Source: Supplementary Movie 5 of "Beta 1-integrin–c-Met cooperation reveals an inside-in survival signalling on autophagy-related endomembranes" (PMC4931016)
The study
The authors ask whether and where in the cell the receptor tyrosine kinase c-Met and the adhesion receptor β1-integrin work together, using several cell lines, grown attached or in suspension, and tests in mice and zebrafish embryos.

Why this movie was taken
It is part of the description of one cell model, the "c-Met-GFP cells". These are human T-REx-293 (HEK-293) cells stably carrying c-Met fused to GFP, switched on by tetracycline; the fusion protein is phosphorylated constitutively. Cells were on poly-L-lysine-coated plastic with tetracycline (0.1 µg/ml) for 16 h; the caption mentions no added HGF (the c-Met ligand). Green is c-Met-GFP, the only marker; β1-integrin is not labelled. Single panel, a single confocal section of the same cells. The caption gives one image every 30 s during 1 h; the file has 100 frames, fewer than the about 120 this implies, so the exact span is unsure. No clock or scale bar is visible in the frames supplied.

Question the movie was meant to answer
How is c-Met-GFP distributed in these living cells, and does its distribution change over time?

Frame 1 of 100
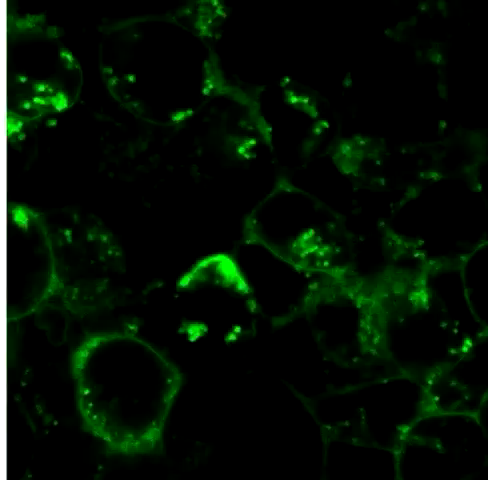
These HEK-293 cells are making c-Met-GFP after 16 h of tetracycline, and the receptor already occupies two places in them: the cell surface and compartments inside. c-Met is a transmembrane kinase made in the ER, matured through the Golgi and delivered to the plasma membrane. In other cells, HGF binding activates it and drives its endocytosis; endosomes then recycle it or send it to lysosomes, and it can keep signalling on the way. Here the fusion is phosphorylated without added HGF, probably because crowded receptors activate one another, so it might internalise constitutively. The movie asks whether this distribution is steady or moving.

In this section, thin continuous outlines and shared borders mark c-Met at the plasma membrane and cell-cell contacts, while puncta and denser clusters lie inside many cells, around dark interiors that are probably mostly nuclei. One rounded cell in the close-up carries c-Met in a broad rim with puncta just inside it; its neighbour has a very bright cap and separate clumps. Expression differs strongly between cells. The puncta fit endosomes, but with no compartment marker, Golgi, secretory carriers or lysosomes are equally possible, and one frame cannot show which way the receptor travels.

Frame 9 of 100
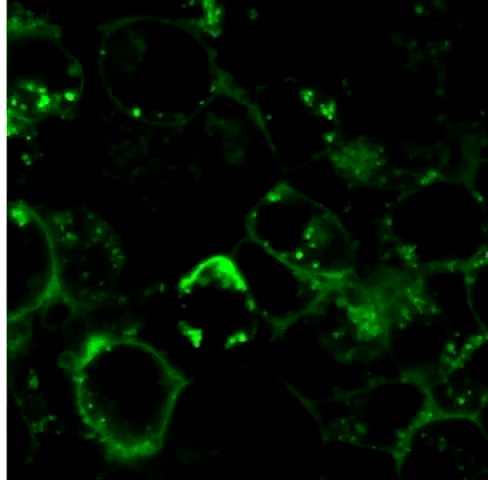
The intracellular c-Met pool is reorganising within a few minutes (roughly 4, at 30 s per image), while the surface pool holds its place. The thin outlines and shared borders persist throughout, but puncta rarely keep the same pattern from one image to the next. That mobility suits vesicles carried by motors along microtubules, as in other cells, more than fixed aggregates.

In the central cell, the dense cluster beside the dark, probably nuclear, area thins stepwise to a few puncta around a dim patch, and a bright spot appears at the cell's far corner only at the end. Its neighbour does the opposite, gathering an elongated cluster into a compact mass. The cells are therefore not shifting c-Met in one common direction. The large rounded cell concentrates signal at one part of its rim, where a small ring, possibly a bleb, is now visible.

Organelles drifting out of this single section could also explain losses, so neither net internalisation nor recycling is shown.

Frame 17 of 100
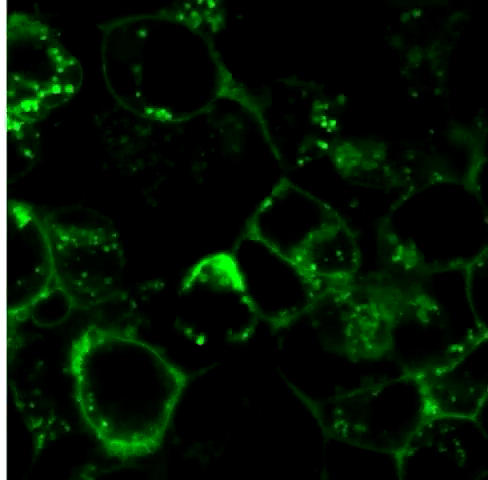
The c-Met-GFP cells keep moving receptor-carrying compartments beneath a stable surface pool, about 4 more minutes on. In the large cell with a thin, even c-Met outline, a few bright puncta shift between membrane and interior, and several line up just under the membrane by the end, while the outline barely changes. They could be carriers about to fuse or endosomes passing by; without a visible fusion or budding event, direction stays open. In the bright edge cell, large puncta repeatedly regroup and end as a string curving under the surface. A dimmer cell gathers scattered puncta into a band beside a clear area, probably its nucleus.

Beside the dimmer cell, a c-Met-lined ring with an empty interior clears out of haze at a cell junction and widens, so a vacuole, a bleb or a gap between cells is swelling there. The rounded cell's own ring gives way to a shallow bulge, with a tinier ring nearby at the end, fitting blebs that come and go.

The capped cell keeps its cap, but its two opposite clumps break into small, dimmer puncta, so they were probably vesicle clusters, not solid aggregates. This happens although the whole field brightens in a single image, probably a detector or display change.

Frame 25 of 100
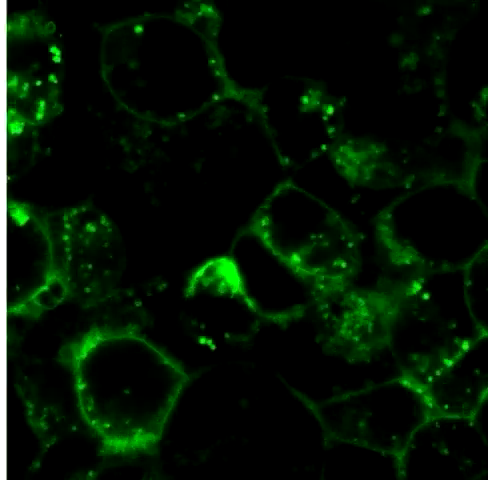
The cells keep redistributing their internal c-Met pool without visibly draining or filling the surface pool, about 4 minutes on. In the large thin-outlined cell, the submembrane cluster splits into separate puncta, which dwindle to one bright spot and are gone from that site within a few images, while puncta appear along its opposite contact. The nearby membrane does not brighten. Fusion is still possible, because delivered receptor would probably spread between images, but the carriers could equally have moved away or left the section.

The dimmer cell's band breaks up into scattered puncta, some ending in a row near its neighbour, so that earlier gathering was transient, not lasting polarisation. The bright edge cell pools its puncta, then disperses them, as its outline draws inward. The capped cell keeps its cap but loses most opposite puncta.

The large c-Met-lined ring at the junction first dents on one side, then becomes two smaller compartments with a shared c-Met-lined wall. A vacuole or intercellular gap being folded or pinched in two would look like this, and so would two blebs pressed together. The rounded cell briefly puts out one or two small rings along its rim, gone again within an image or two, which suits short-lived blebs.

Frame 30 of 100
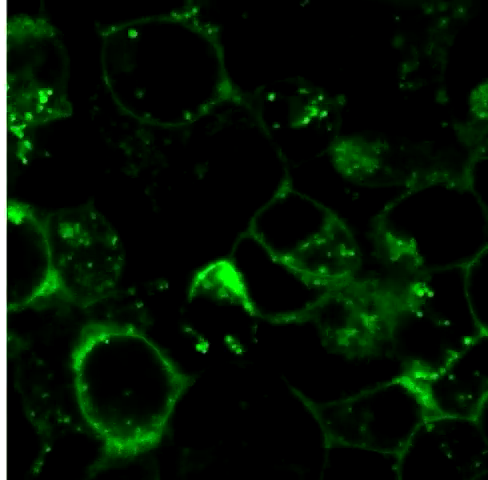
The cells keep changing the positions of their internal c-Met rather than its overall amount: over about 2.5 minutes compartments regroup while the signal of the whole field changes by only about 2% and most of the surface pool stays put. In the dimmer cell, the row beside its neighbour breaks up within one image and puncta then gather into an inner cluster. The bright edge cell likewise loses puncta along its outer border while others cluster deeper inside, fitting transport along microtubules, though vesicle identities are unknown.

The large thin-outlined cell shows several puncta inside and along its membrane, most of which are gone again within a minute or so, but one bright spot lingers near the surface, so compartments differ in mobility or tethering. The capped cell regains two clumps opposite its cap, so its earlier loss was not lasting depletion; movement into the section could explain this.

The two-lobed, c-Met-lined ring at the junction shrinks and closes, leaving a solid bright patch where its walls collapsed together. This fits a collapsing vacuole or closing gap between cells, but a retracting bleb remains possible.

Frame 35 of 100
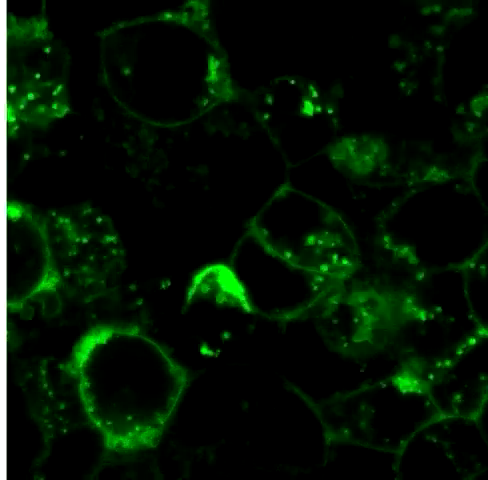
The c-Met-GFP cells now gather some internal pools while dispersing others, again with most membrane outlines unchanged, so each cell seems to position its compartments independently. In the large thin-outlined cell, puncta collect beside the junction and within about a minute form an elongated cluster lying along the inside of that contact. Motor transport toward this side is likely, although a cluster entering the section would look similar. Its small neighbour packs scattered puncta into a compact mass, while the dim round cell on the other side of the culture breaks an inner cluster into many separate puncta.

The surface-associated signal is not entirely fixed: the rounded cell's rim thickens and brightens on one side over successive images, and the elongated patch at the lower cell junction contracts into a compact mass. Membrane folding, local vesicle accumulation or a tilt of the membrane could each explain this. The capped cell keeps its cap as its opposite clumps shrink again, supporting transient vesicle clustering.

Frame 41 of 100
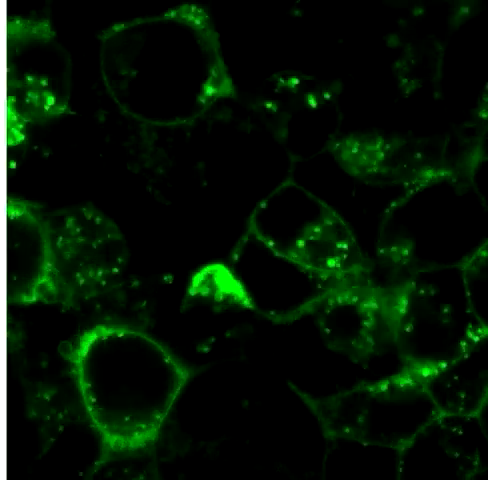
The cells are redistributing c-Met along contacts as well as deeper inside. Over about 3 minutes, the compact mass at the lower junction stretches into a strip along the shared border, with distinct puncta within and beside it. I previously grouped this mass with surface-associated signal; it now looks at least partly like clustered vesicles, perhaps spreading along cytoskeletal tracks, though membrane remodelling could contribute. Nothing shows whether they fuse there.

The large thin-outlined cell loses its elongated cluster within one image, then regathers puncta at the nearby corner, so this position is revisited rather than held. Its small neighbour splits its compact mass into separate puncta.

Above the strip, a hazy sheet gives way to puncta around a dark, probably nuclear, area. The section may now cut deeper through these cells, so this is not clear evidence of transport. The rounded cell's thickened rim thins, and a faint c-Met-lined ring reappears outside it, probably a new bleb. Most outlines persist.

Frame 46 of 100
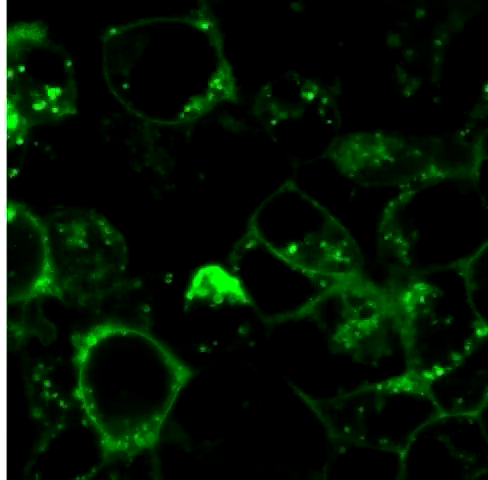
The cells keep reshuffling internal c-Met over about 2.5 minutes, now most strikingly in the cell above the lower junction. Its puncta ringed a dark area at first; within a minute or so they fill that area and merge into a dense, tangled cluster, which then loosens around a small gap. Vesicles cannot cross a nucleus, so either they slid over or under it as the cell or section shifted, or my earlier nuclear reading was wrong and this was a vacuole or vesicle-free cytoplasm. Neighbouring outlines hold, so a large focus shift is unlikely.

In the adjoining central cell, some puncta gather into a bright mass and split again, while one bright punctum stays in nearly the same place beside the contact, probably tethered or too large to move fast. The junctional strip resolves into a patch plus a row of separate puncta along the border, supporting clustered vesicles there. The large thin-outlined cell scatters, then regathers, puncta at its favoured corner. Surface outlines neither fill nor drain visibly.

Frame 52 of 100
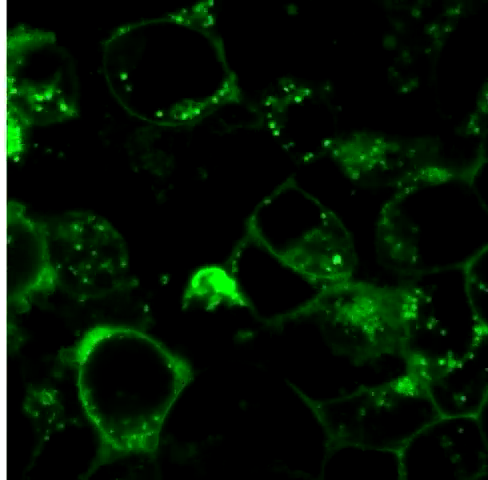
The cells keep sorting internal c-Met into short-lived clusters over about 3 minutes, while most surface outlines hold. In the cell above the lower junction, the small gap closes within about a minute; its vesicles spread out, align briefly into an oblique streak, then pack into a dense central mass. So quick a closure makes vesicle-free cytoplasm likelier than a nucleus there, though organelle movement through the section remains possible.

In the central cell, one bright punctum stays beside the contact through nearly all of this interval, creeping a short way along it while its neighbours rearrange from image to image, and it is gone only in the last image. That supports a tethered or slow, large compartment that was then released, fused or left the section. A bright spot ends up on the cell's other side, but I cannot link the two. The junctional strip contracts to a compact mass as a second cluster forms on the adjoining contact. Puncta also line up between the small dim cell and its hazy neighbour, suggesting a shared track or contact.

The rounded cell's rim thickens again on one side. Its faint ring is missing for a minute or two and then re-forms beside the rim, so this part of the surface probably blebs repeatedly.

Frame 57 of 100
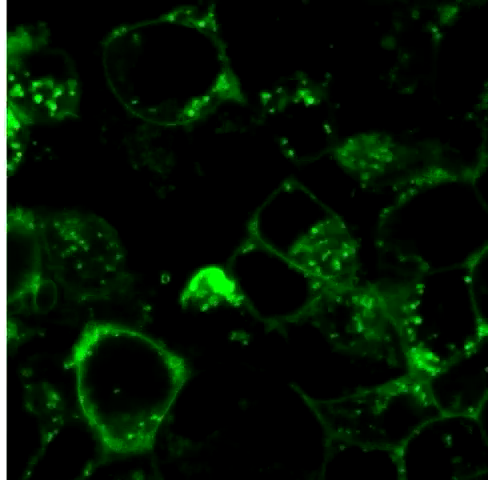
The cells dissolve some internal c-Met clusters while building others beside cell contacts, over about 2.5 minutes. In the cell above the lower junction, the dense central mass loosens into a ring-like tangle, shrinks and breaks into scattered puncta, so this packing lasted only minutes. Nearby, a cluster resolves within one image into a row of puncta facing a dark interior. The row then persists while individual puncta shift, suggesting vesicles held at a boundary or following a shared track. The upper cell of the central pair instead fills its cytoplasm with puncta.

At the junction, the lower mass loosens as the cluster on the adjoining contact grows bright and compact. The two may lie in different cells, so this need not be transfer between them.

One surface pool does change: the cell at the culture's edge beside the dim round cell loses its sharp c-Met outline, which broadens and fades to haze along their contact. A membrane tilting or rising out of the section is likelier than receptor loss, because the edge blurs as it dims. At the foot of this contact, haze resolves into a thin c-Met-lined ring, which fits a bleb, though a vacuole remains possible. Other outlines persist without clear net loss or gain.

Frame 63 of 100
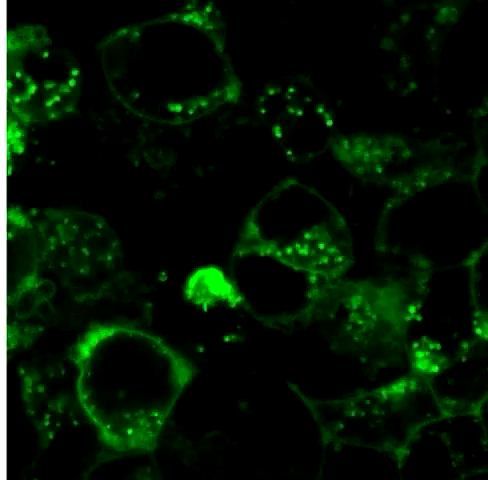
The cells now concentrate c-Met compartments at one junction while dispersing them elsewhere, over about 3 minutes. The row of puncta facing the dark interior holds for about a minute. It then breaks up: its upper members draw into a small cluster, and others appear between the row and the bright junctional cluster. That fits short-range transport along the boundary, though I cannot follow individual vesicles. The junctional cluster itself loosens, tightens and opens again into separate puncta, so it is an assembly of vesicles rather than one large body. A second cluster builds across the visible border, supporting independent pools in neighbouring cells.

The large thin-outlined cell loses much of its corner mass as puncta line its adjoining membrane, while its small neighbour spreads clustered puncta around a dark area. The central cell rounds up with its outline intact. The ring beside the dim cell persists and gains adjoining rings, fitting several blebs or vacuoles. Surface c-Met shows no clear net change.

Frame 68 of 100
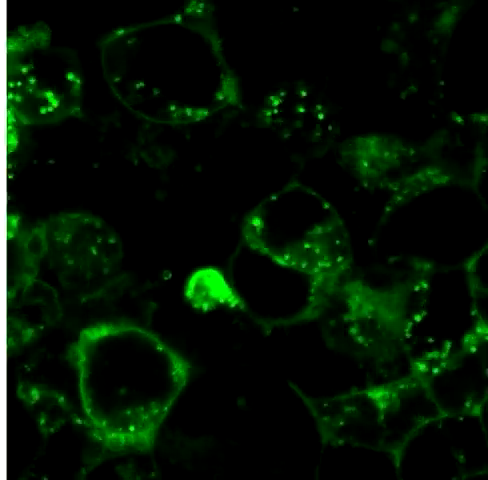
The junction cluster now unpacks while its vesicles re-form a row along the boundary, over about 2.5 minutes. The cluster is compact at first, opens around a gap, then spreads into separate puncta; meanwhile a row reappears facing the dark interior where the earlier one broke up. Vesicles therefore seem to revisit this route, which suggests a shared track or a narrow strip of cytoplasm beside a nucleus or vacuole. Across the border, the neighbour's strip contracts into a patch extending inward, again out of step.

In the central cell, clustered puncta spread out, signal thickens along the lower contact, and a bright spot then forms at the far corner. This order fits transport along the cell edge, though I cannot trace individual carriers.

The small neighbour gathers puncta on one side and then scatters them as its outline fades, so it may be leaving the section. Small rings beside the dim cell give way to a larger faint outline, by bleb or vacuole remodelling. Most other outlines persist.

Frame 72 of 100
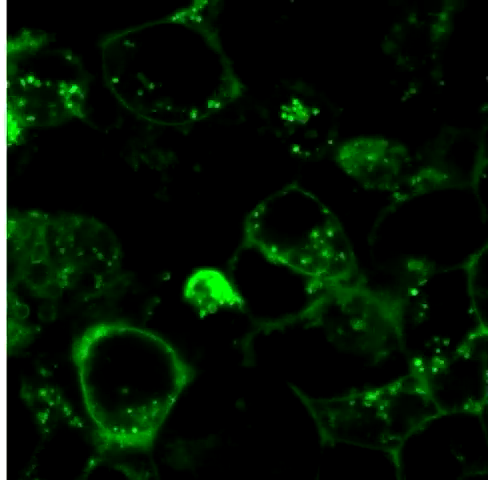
The cells gather c-Met compartments in one place while loosening them in another, over about 2 minutes. The small neighbour draws its scattered puncta into a tight cluster within about 1.5 minutes, and the cluster then loosens into distinct dots, so it is packed vesicles rather than one fused body. Inward transport along microtubules is likely. Its bright pool and faint rim remain, which weakens my suggestion that this cell was leaving the section.

In the central cell, the far-corner spot is gone within one image; puncta return there about a minute later and then spread along the membrane. Opposite, puncta align into a column reaching the lower contact, then separate, perhaps along a shared track. One punctum stays at the upper side membrane throughout, suggesting tethering.

The row facing the dark interior thins, and the junction vesicles disperse. A short c-Met-lined process appears below the central pair, probably a membrane protrusion. Most outlines hold.

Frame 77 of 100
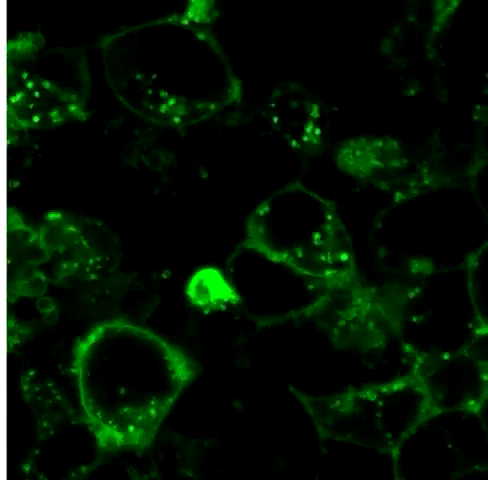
The c-Met-GFP cells keep moving receptor compartments along their edges, about 2.5 minutes on, without visibly draining the surface pool. In the large thin-outlined cell, puncta line up under the membrane within an image, then regroup deeper and farther along that side by the end. This order fits motor transport along a track beneath the membrane, although individual carriers cannot be followed. In the central cell, a spot grows at the far corner, then puncta appear progressively higher along that side while the corner dims to haze, suggesting travel along the edge rather than delivery at one site. Its upper-side punctum no longer holds one position, so any tethering was brief.

The small neighbour's cluster stretches, branches and separates into puncta around a dark area, again showing reversible packing. The rounded cell's thickened rim thins on one side and thickens on another, so this signal is regionally mobile. Between the dim round cell and the rounded cell, small c-Met-lined rings end as a brighter touching pair, fitting blebs or vacuoles that are still being remodelled. The short process below the central pair is gone, by retraction or leaving the section.

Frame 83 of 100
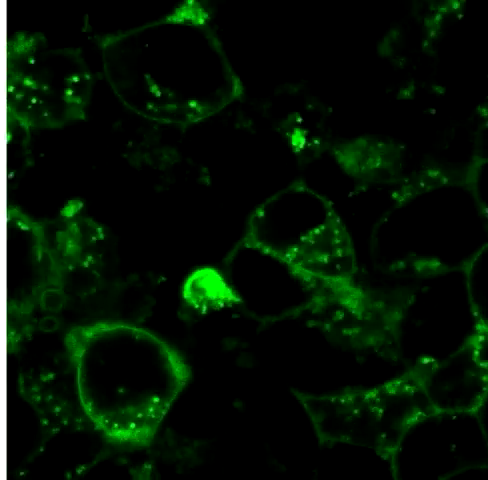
The c-Met-GFP cells alternate between packing and unpacking their internal compartments, over about 3 minutes. In the upper cell of the central pair, a few large puncta persist for about 1.5 minutes. Within an image or two they give way to many smaller ones, which line the dark, probably nuclear, interior and then fill the wedge of cytoplasm beside it. The haze at the opposite corner thins meanwhile. The large puncta may have been clusters that dispersed, or large endosomes that divided; a different layer of vesicles entering the section could look similar, although the outline holds.

The small neighbour draws its puncta from an arc into a cluster, loosens them, and then packs them into one bright mass within a single image, again suggesting reversible clustering. In the large thin-outlined cell, puncta leave the corner and some align in a short inner row, probably on a shared track.

The edge cell beside the dim round cell regains a c-Met outline around a dark interior where haze and puncta had lain, and a narrow gap opens between the two cells for a few images. Its return fits a membrane moving back into the section, not new receptor. The rounded cell's rim broadens into a shoulder on one side, by membrane folding or tilt. Elsewhere surface c-Met shows no clear net change.

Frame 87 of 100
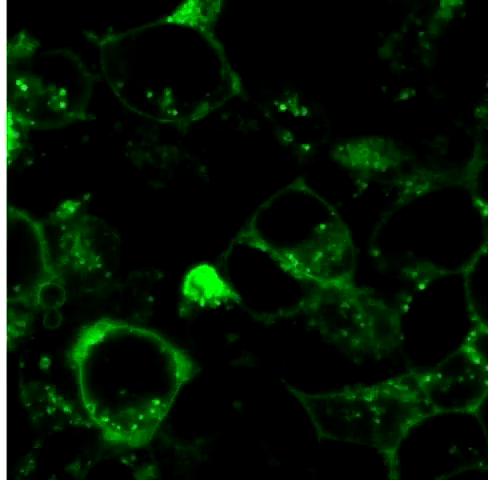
The cells again show that packing of c-Met compartments is reversible, now within about 2 minutes. The small neighbour's bright mass opens into separate puncta within one image, and these then spread outward until they sit around a dark area, so it was a tight vesicle cluster, probably pulled in and released by motors.

In the upper cell of the central pair, the many small puncta in the wedge give way to fewer, larger ones beside the dark interior. Most of these are gone by the end, leaving haze and a patchy accumulation along the lower contact. This return to larger puncta favours clustering and dispersal over one-way endosome division, though fusion or vesicles crossing the section remain possible.

The rounded cell's shoulder thickens and brightens, suggesting more membrane folding, tilt or local vesicle accumulation. Two c-Met-lined rings beside the dim cell persist and come to touch, so they are not very short-lived blebs; vacuoles or detached blebs would fit. Most surface outlines hold.

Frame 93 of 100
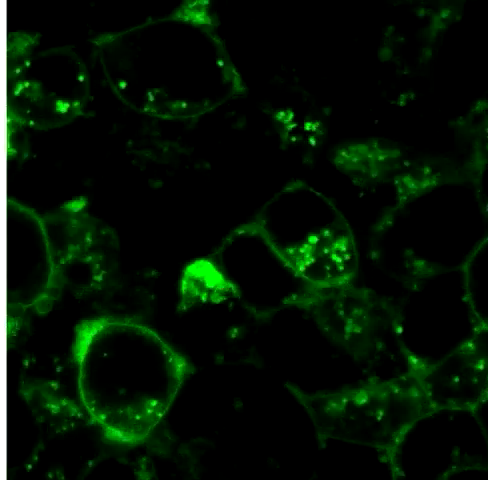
The upper cell of the central pair refills its cytoplasmic wedge with c-Met compartments over about 3 minutes, so the earlier loss was temporary. Puncta emerge from haze, then become larger, brighter and more numerous beside the dark interior, while the patchy accumulation along the lower contact gives way to a thin, continuous border. Vesicles may have moved off the contact and clustered inward, perhaps with some fusion. However, the small neighbour also passes from fine, scattered puncta to bright clumps, and the nearby hazy cell becomes more punctate, so a slight focus shift may contribute.

In the large thin-outlined cell, puncta spread from the base along the membrane. One stays near the surface for about 1.5 minutes while another on the opposite side ends farther up, again suggesting tethered and mobile compartments.

The dim round cell, until now filled with scattered puncta, shows a sharp round c-Met-free area with puncta around its edge. It is probably the nucleus coming into the section, though a large vacuole is possible. The two rings beside this cell shrink to a small patch, fitting collapse or movement out of the section. Most surface outlines persist without clear net gain or loss.

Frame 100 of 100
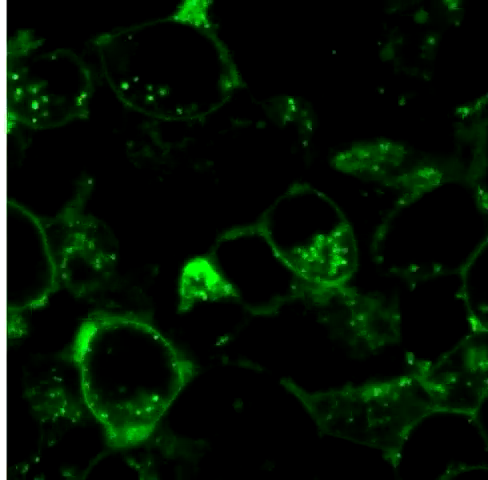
The cells end the movie with c-Met-GFP still divided between a stable surface pool and constantly rearranging internal compartments. Over about 3.5 minutes, the upper cell of the central pair clumps its large puncta around a gap, then spreads them into a finer, connected-looking mass. The mass stays within the wedge and never enters the dark interior, which supports a nucleus there. The dim round cell likewise keeps puncta around its dark area.

The adjacent large cell resolves a diffuse patch on its lower border into a shifting row of separate puncta, probably vesicles following the edge. The small neighbour compacts its puncta, then loses most within a minute; dispersal or exit from the section could explain this. In the large thin-outlined cell, basal puncta give way to a small group, while one near-surface punctum barely moves, as it has for about 5 minutes, suggesting tethering.

Overall, c-Met's distribution is steady between surface and interior but dynamic within. Slower changes build up underneath: compared with the start, the capped cell's arc is compact, and the rounded cell has about twice the depth of c-Met-bearing cytoplasm below its dark interior. Balanced constitutive trafficking would fit, but the movie shows neither endocytosis nor recycling directly.

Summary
C-Met is a membrane-spanning receptor kinase that, in other cells, is internalised on activation, can signal from endosomes, and is then degraded or recycled [PMC9624249]. Here HEK-293 cells made c-Met-GFP for 16 h without reported HGF. They held it at the surface and in internal compartments throughout about 50 min (at 30 s per image; up to 1 h if the images span the stated hour). Thin outlines and cell-cell borders mostly persisted, although cells changed shape and some rims thickened locally. One edge cell's outline blurred away and later returned, probably by leaving and re-entering the section. Inside, puncta clustered, aligned beside membranes and dispersed within one to a few minutes, out of step between cells. In the upper central cell, a loose cluster (start) became scattered puncta (about 14 min), a dense patch (28 min), a few large puncta (38 min) and a packed mass (end). Motor transport along microtubules probably drives this, but compartments crossing the section contribute. Two changes were slow: the capped cell's broad arc became a compact mass, and the cytoplasm below the rounded cell's dark interior roughly doubled in depth and gained puncta.

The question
The movie answers partly. It shows clearly that c-Met-GFP occupies both the plasma membrane and internal compartments, in proportions that differ between cells (frames 1, 30, 57, 77 and 100). The distribution changes locally within minutes: the upper central cell and the large thin-outlined cell show this best. There is no common shift from surface to interior or back. The thin-outlined cell's rim brightness stayed within about 20% of its mean after one abrupt whole-field brightening (frames 11 to 12), which looks instrumental. A steady outline does not mean immobile receptors, since exchange could be balanced. In other work, activated c-Met is internalised with β1-integrin and signals from LC3-bearing endomembranes [PMC9624249]; these puncta could include such compartments, but the movie does not identify them, show endocytosis, recycling or signalling, or test β1-integrin.

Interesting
First, the capped cell's arc contracts to a compact mass with a dark gap, while its opposite clumps largely disappear (frames 1, 57, 77, 100). I called it a cap, but it could be a Golgi or recycling pool, or folded membrane. Z-stacks with Golgi, Rab11 and membrane markers would tell.

Second, puncta repeatedly cluster and disperse, yet a few hold still. One beside the upper central cell's contact crept only slightly for about 5 min (frames 42 to 51), and one in or over the rounded cell's dark interior kept its place for about 20 min (frames 57 to 100). Reversible motor transport with some tethering is likely; fusion and division are less certain. Rab4 vesicles, which can carry c-Met, average 0.37 µm/s in HGF-treated cells [PMC6519375], or about 11 µm between images here, so single carriers cannot be followed. Fast volumetric imaging, nocodazole or dynein inhibition, and Rab5, Rab7 and LAMP1 markers would test this. If GFP sits on c-Met's cytoplasmic tail, it faces the cytosol on endosomes and would dim in acid (EGFP pKa 5.9 [PMC4207750]) only after sorting into their lumen, so lysosomal c-Met may be underestimated.

Third, c-Met-lined rings form, divide, merge and collapse at the junction beside the dim cell from the first frame on (clear in frames 20, 25, 57, 63, 77 and 87), and others come and go on the rounded cell's rim. They could be blebs, vacuoles, gaps between cells or released vesicles. In the paper's companion movies, cells of this line on plastic start flat, and as c-Met-GFP comes on they round up, heap together and show clear round swellings at the edges. Blebbing linked to weakened adhesion is therefore plausible here, but there is no uninduced time course. A membrane dye, an extracellular fluid tracer, z-stacks and uninduced cells would separate these.

